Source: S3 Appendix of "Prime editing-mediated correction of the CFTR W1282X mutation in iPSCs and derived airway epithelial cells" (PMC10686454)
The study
The authors made induced pluripotent stem cells (iPSCs) from a human cystic fibrosis patient homozygous for W1282X, a nonsense mutation in the chloride/bicarbonate channel CFTR. They used prime editing, a CRISPR-based method, on these cells, differentiated the cells into airway epithelium and lung organoids, and tested CFTR function.

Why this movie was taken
It shows lung organoids grown from an edited iPSC clone (PE-iPSCs), in which one of the two CFTR alleles carries the normal W1282 sequence. A companion movie shows unedited W1282X organoids. Organoids were seeded at about 25 per well on a glass-bottom 15-well slide. Forskolin (10 µM), used to stimulate CFTR, was added just before imaging. A single greyscale bright-field panel shows one well; the nuclear dye (NucBlu) used in the assay was imaged in a separate channel and is not evident here. Images were taken every 20 min for 8 h; the printed clock reads hours:minutes, 0:00 to 8:00. Scale bar 1000 µm.

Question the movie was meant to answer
Does the size or appearance of organoids from edited cells change over time after forskolin is added, and if so, how?

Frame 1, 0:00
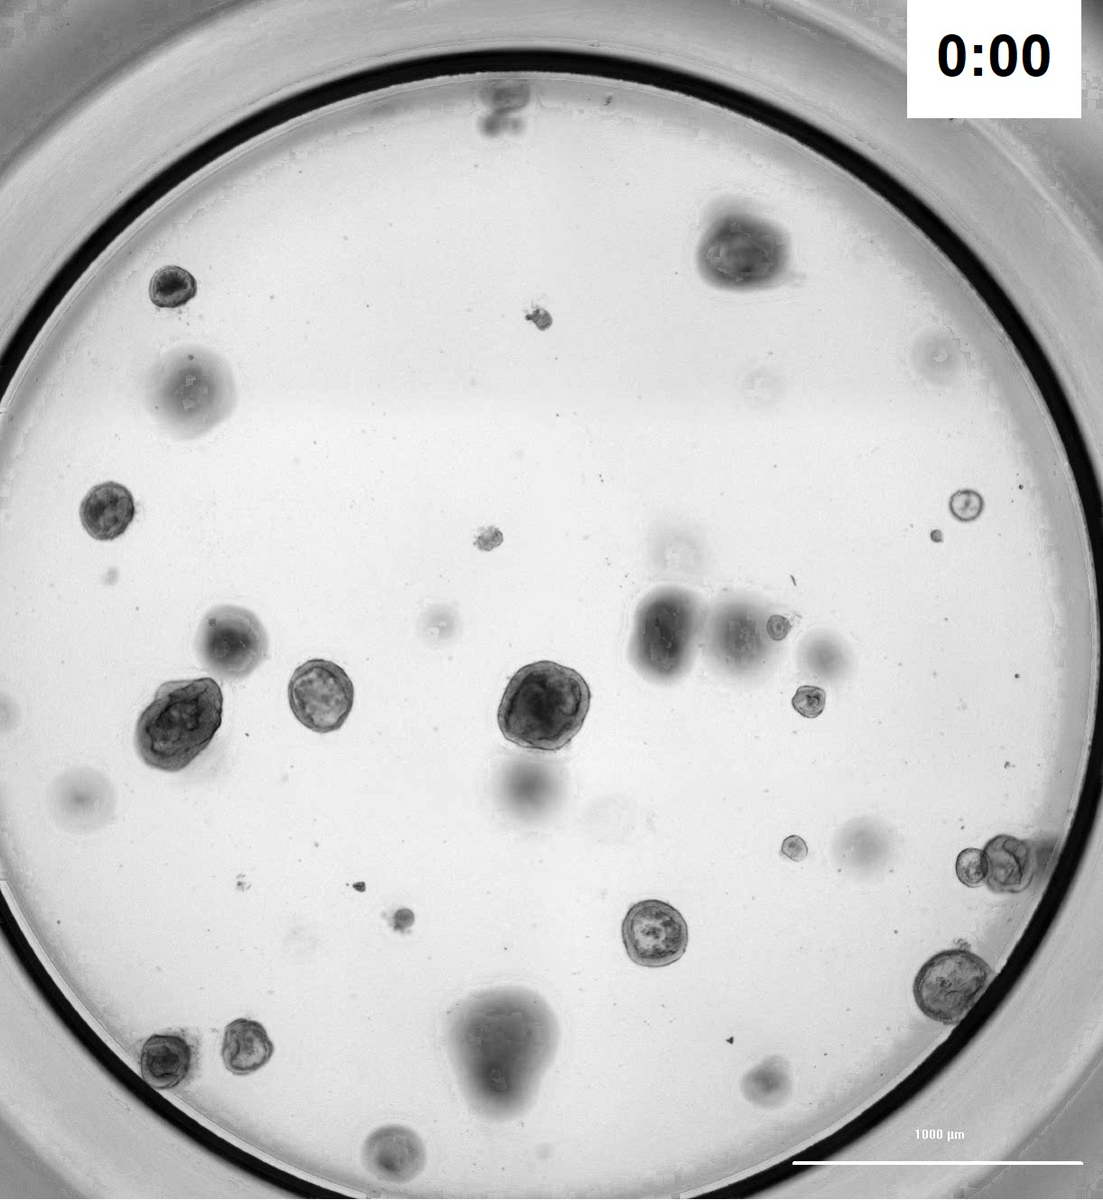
These lung organoids are hollow balls of epithelium, and the film asks whether their cells can pump fluid inward. In such organoids the apical membrane usually faces the lumen, although bright-field cannot show polarity here. Forskolin activates adenylyl cyclase, cAMP rises, and PKA phosphorylates CFTR's regulatory domain so that the channel can open. Chloride and bicarbonate then leave through the apical membrane, sodium and water follow, and the lumen inflates, stretching the wall. W1282X removes the end of the second nucleotide-binding domain, and nonsense-mediated decay depletes the transcript, so unedited cells have little working channel. These cells carry one corrected allele, and swelling would suggest that it supplies enough CFTR for secretion.

At 0:00, just after forskolin, the organoids are at or near their resting state. They range from roughly 100 to over 300 µm across and differ in how open they are. Some already enclose a pale lumen within a distinct wall, whereas the larger ones left of and at the centre are dense, with folded inner contours that suggest slack epithelium around little fluid, or cells and debris filling the lumen. Those folds may be spare surface that fluid could unfold. Blurred organoids lie at other depths, so their outlines are poor measures of size.

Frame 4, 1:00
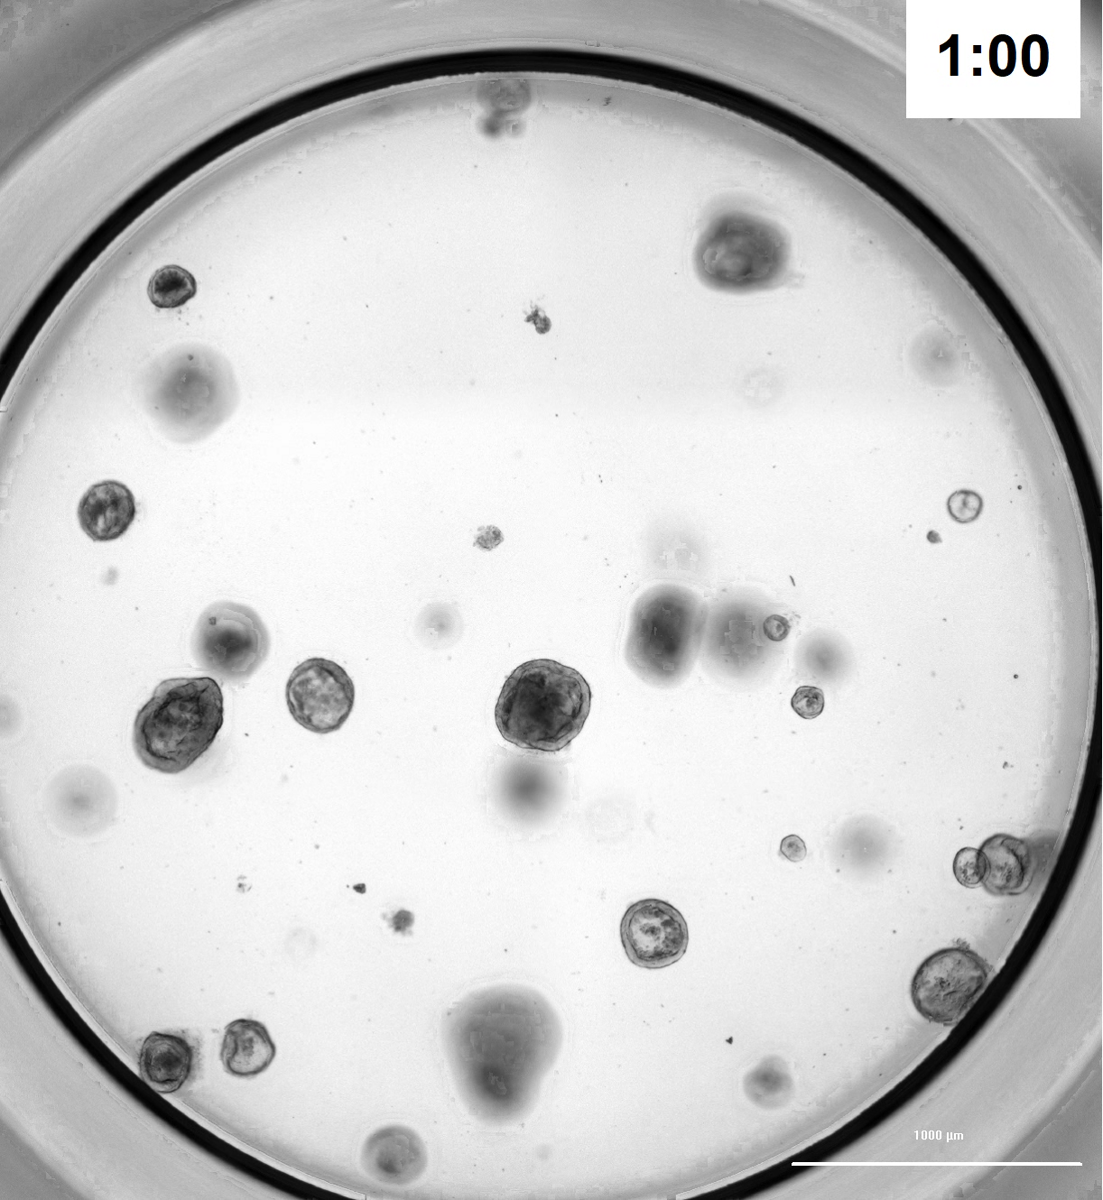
The edited organoids have probably begun to secrete fluid into their lumens, but the response starts slowly. Outlines hardly change in the first 20 minutes, and by one hour the dense central organoid has widened by only about 3-4%, or roughly 10% in volume if it expands as a sphere. Its inner folds look smoother and the rim of epithelium around them is thinner, as if incoming fluid were first taking up slack and thick tissue. Fluid used this way barely moves the outline, so the true start of secretion may be earlier than the swelling suggests. Its neighbours to the left widen by a similar 3-4%, and the small folded organoid near the lower-left rim by about 6%, with a paler interior inside a clearer wall. The compact cell fragments do not enlarge, which argues against a simple change in magnification.

cAMP signalling typically activates CFTR within minutes, so the slow gain in volume probably reflects the time needed for ion transport to draw in water. Cell division is unlikely to enlarge many organoids within an hour. Slight focus drift could still account for some of the change, especially in blurred organoids, and this well alone cannot show that the corrected allele is responsible.

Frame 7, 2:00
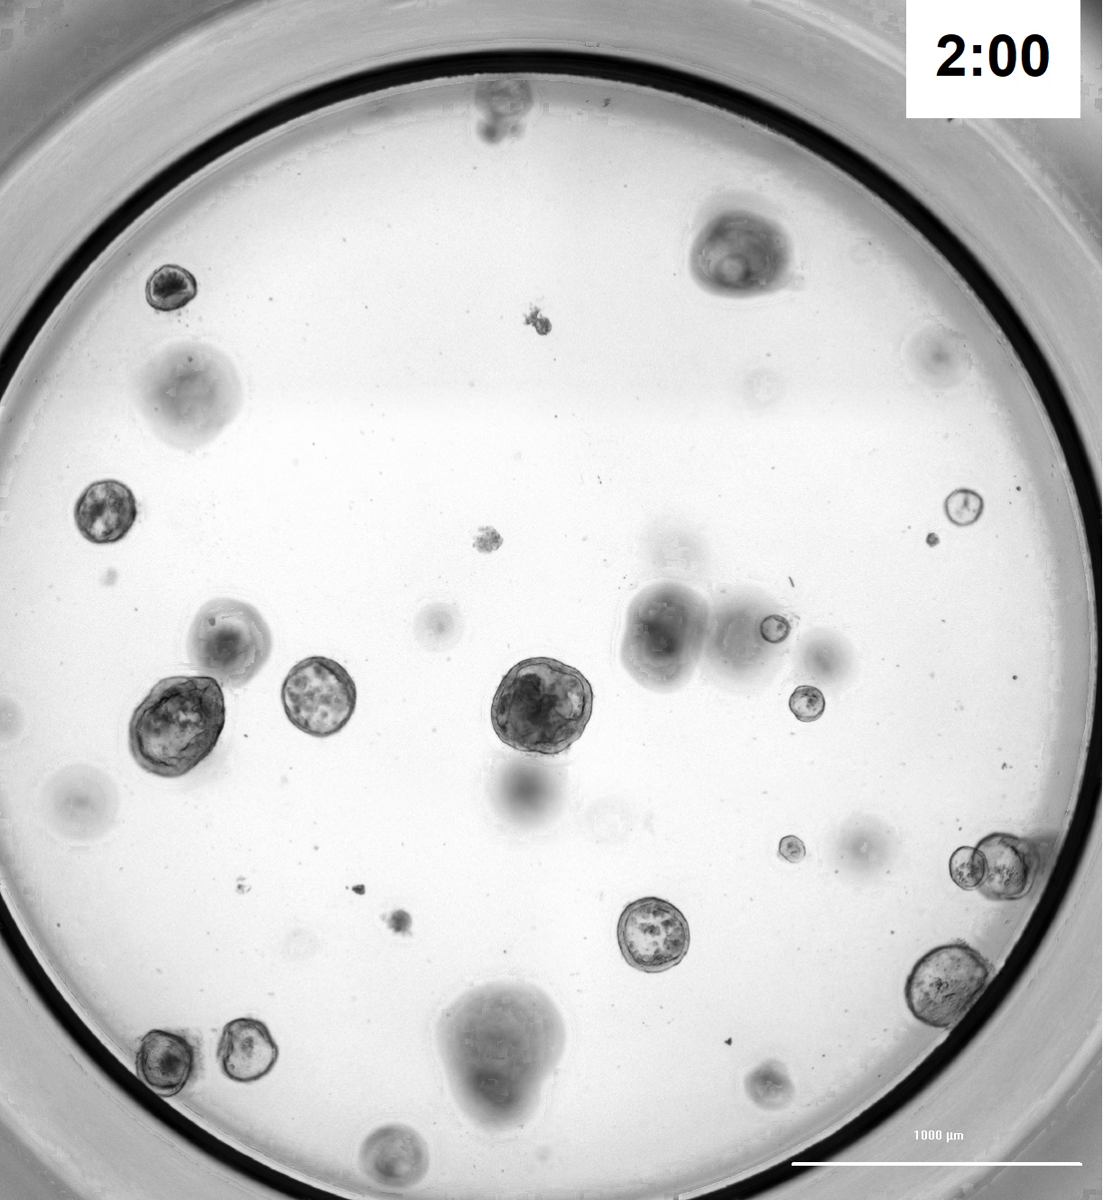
The organoids are now filling about twice as fast as in the first hour: across the sharp ones the hourly gain in diameter rises from about 3% to nearly 7%. Secretion has probably reached its working rate, or the slack that hid early filling has been used up. The gain is too widespread and directional to put down to focus drift, which weakens that caveat. The dense central organoid has widened by roughly 5-6% since 1:00, and the open organoid to its left by about 7-8%, or around a quarter in volume if it expands as a sphere.

The extra volume appears to be luminal fluid. In the central organoid a paler space is opening between the outer wall and the dark inner mass, and in its left neighbour the mottled contents have spread into separate clumps within a clearer lumen. Those clumps are probably shed cells, debris or mucus, or cell clusters on the wall. Fluid would dilute and part them, whereas proliferation should add cells rather than clear space. Continued expansion suggests that anion secretion outpaces absorption and leakage, as expected if CFTR is active. One of the smallest organoids on the right, which has no clear lumen yet, has hardly grown, and the solid fragments stay about the same size.

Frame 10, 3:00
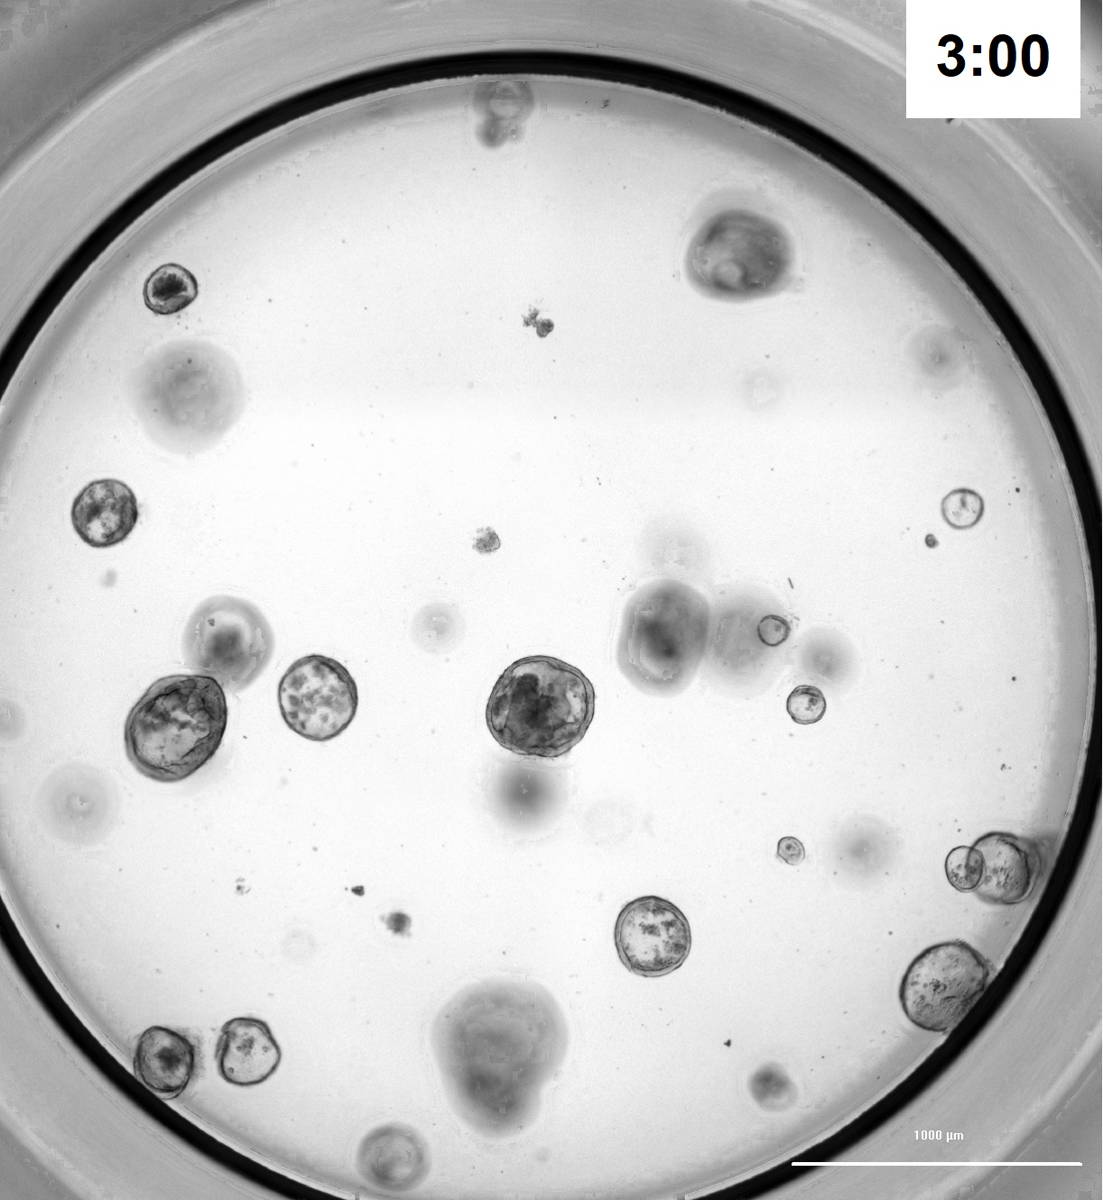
The edited organoids keep filling at the pace of the second hour, so secretion has not yet been balanced by absorption, leakage or wall tension. The central organoid and the open one to its left each widen by about 6-7%, perhaps 18-22% in volume if they expand as spheres, with no sudden jump or collapse. The epithelium therefore seems to be holding its fluid, probably behind intact tight junctions. Small thin-walled organoids near the right side swell by about 8%, so the response is not confined to the large, folded ones.

The epithelium thins as it is stretched: the rim of the central organoid has gone from roughly 37 µm at the start to 23 µm. Its pale luminal space widens while the dark inner mass stays largely together, with one straight edge running to the wall. This suggests a cohesive cell mass, tissue fold or mucus plug that incoming fluid flows around rather than disperses. In the small organoid near the lower-left rim, the fold that pushed into its lumen at the start has largely opened into a straight, thick side. Pressure has taken up that slack but has not yet rounded the wall, which may be stiffer there.

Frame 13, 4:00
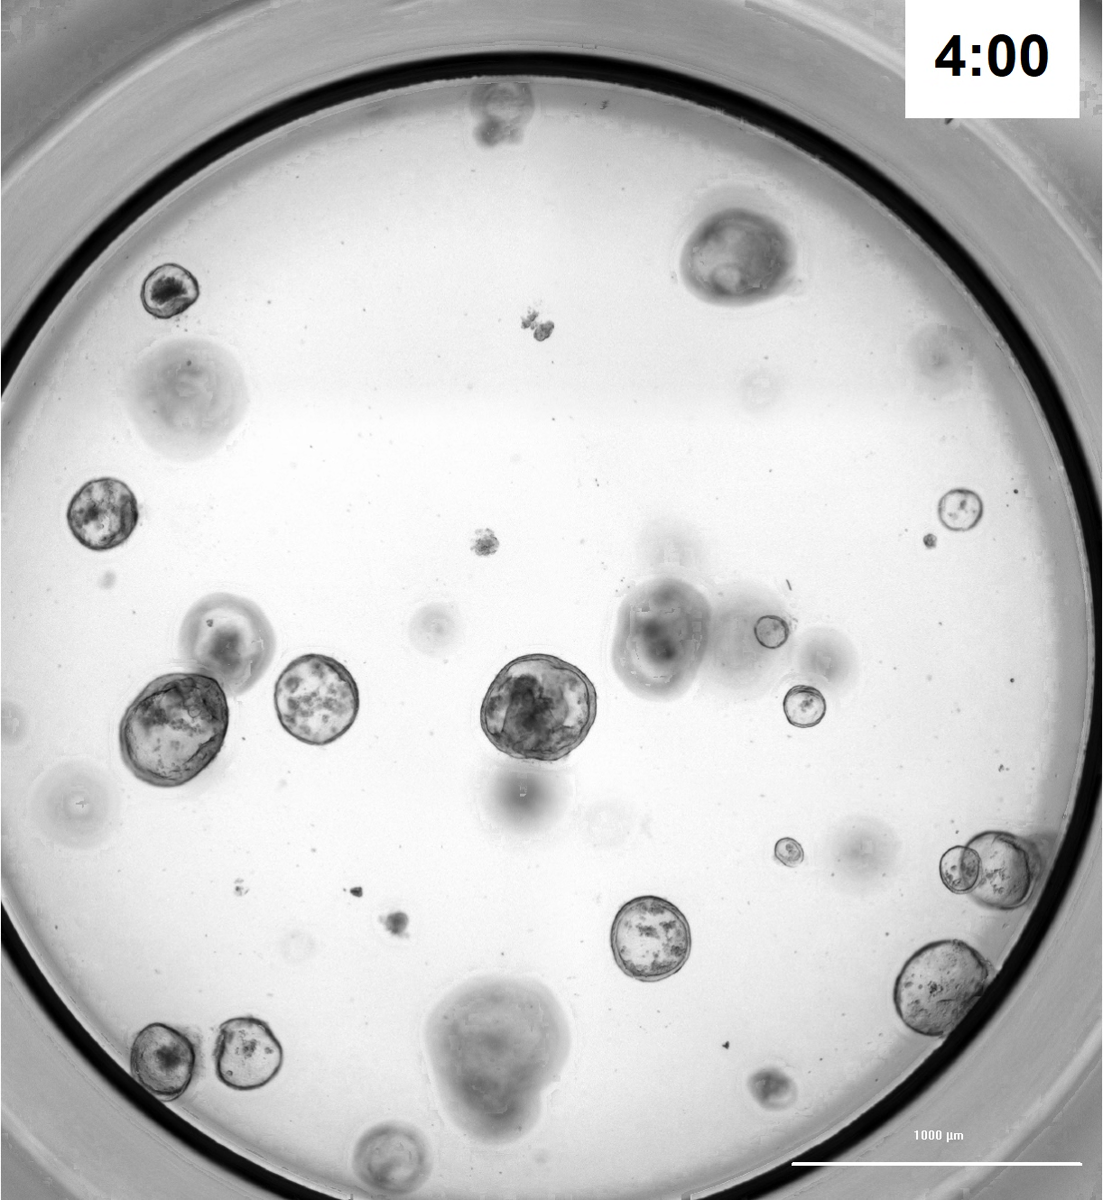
The edited organoids are still taking on fluid four hours after forskolin, with no sign of a plateau. The central organoid, the open one to its left and the large folded one further left each widen by about 5-6%, or roughly 17-19% in volume if they expand as spheres. The fractional gain is beginning to slip, but these three walls still move outward by about 9-11 µm an hour. An outline advancing evenly means each patch of wall moves a similar amount of fluid per hour, so whole-organoid secretion must rise as surface area grows.

The larger organoids advance faster in absolute terms than the small thin-walled ones, probably because their folds hold more secreting epithelium than their outline shows. In the open organoid the clumps move apart without obvious enlargement, again favouring fluid over proliferation. The lower-left organoid is clearing and enlarging, but one side stays straight and thick and the opposite shoulder is flattened, so its wall yields unevenly. The very small organoid on the right that hardly grew in the first two hours now has a visible lumen and is enlarging, which suggests that a cavity must open before secretion shows as swelling. The solid fragments keep their size.

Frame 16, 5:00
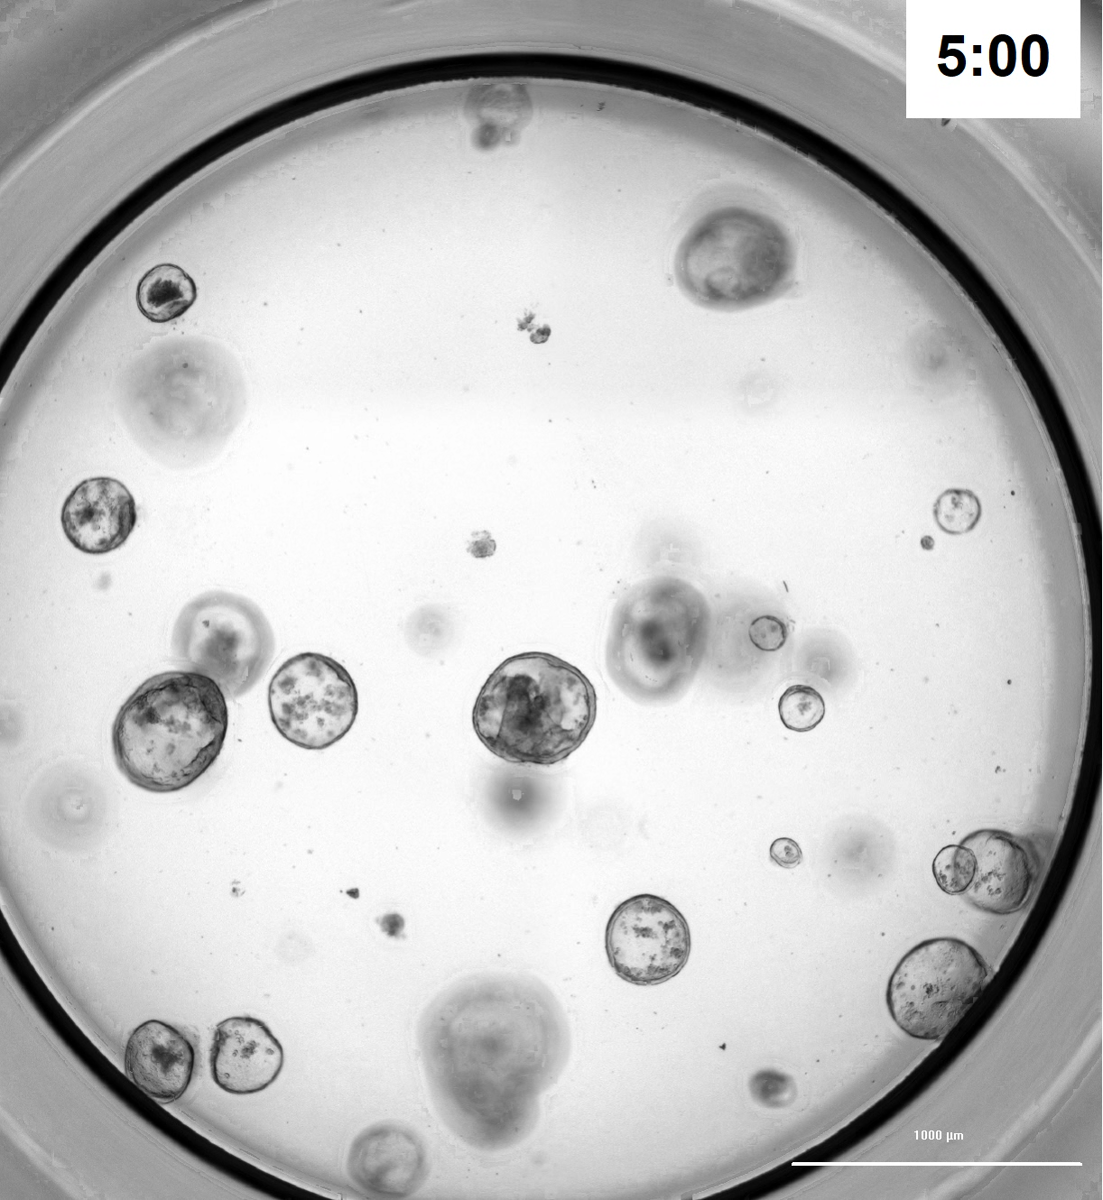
The edited organoids are still secreting faster than they lose fluid after five hours, and none has visibly plateaued or ruptured. The central organoid, its open neighbour and the large folded one widen by another 5-6% each, about 16-19% in volume if they expand as spheres. The fractional gain is lower than at 2:00-3:00, but the walls advance at nearly the same absolute rate, so secretion per patch of epithelium is probably holding up, which fits CFTR staying active.

The folds I invoked at 4:00 cannot alone explain why larger organoids advance faster: the smooth-walled open organoid outpaces the small thin-walled ones too. The small ones still widen by about 5-7%, so small and large organoids expand by similar fractions, and higher pressure in a small sphere does not seem to hold them back. The stretched epithelium continues to thin, and the central organoid's rim is now about half its starting thickness, as expected if its cells flatten to cover a larger surface.

In the central organoid, clear fluid now flanks the dark mass, which spans much of the lumen and may be anchored to the wall. The lower-left organoid shows a slight notch on the shoulder opposite its straight side, where the wall is expanding less than around it.

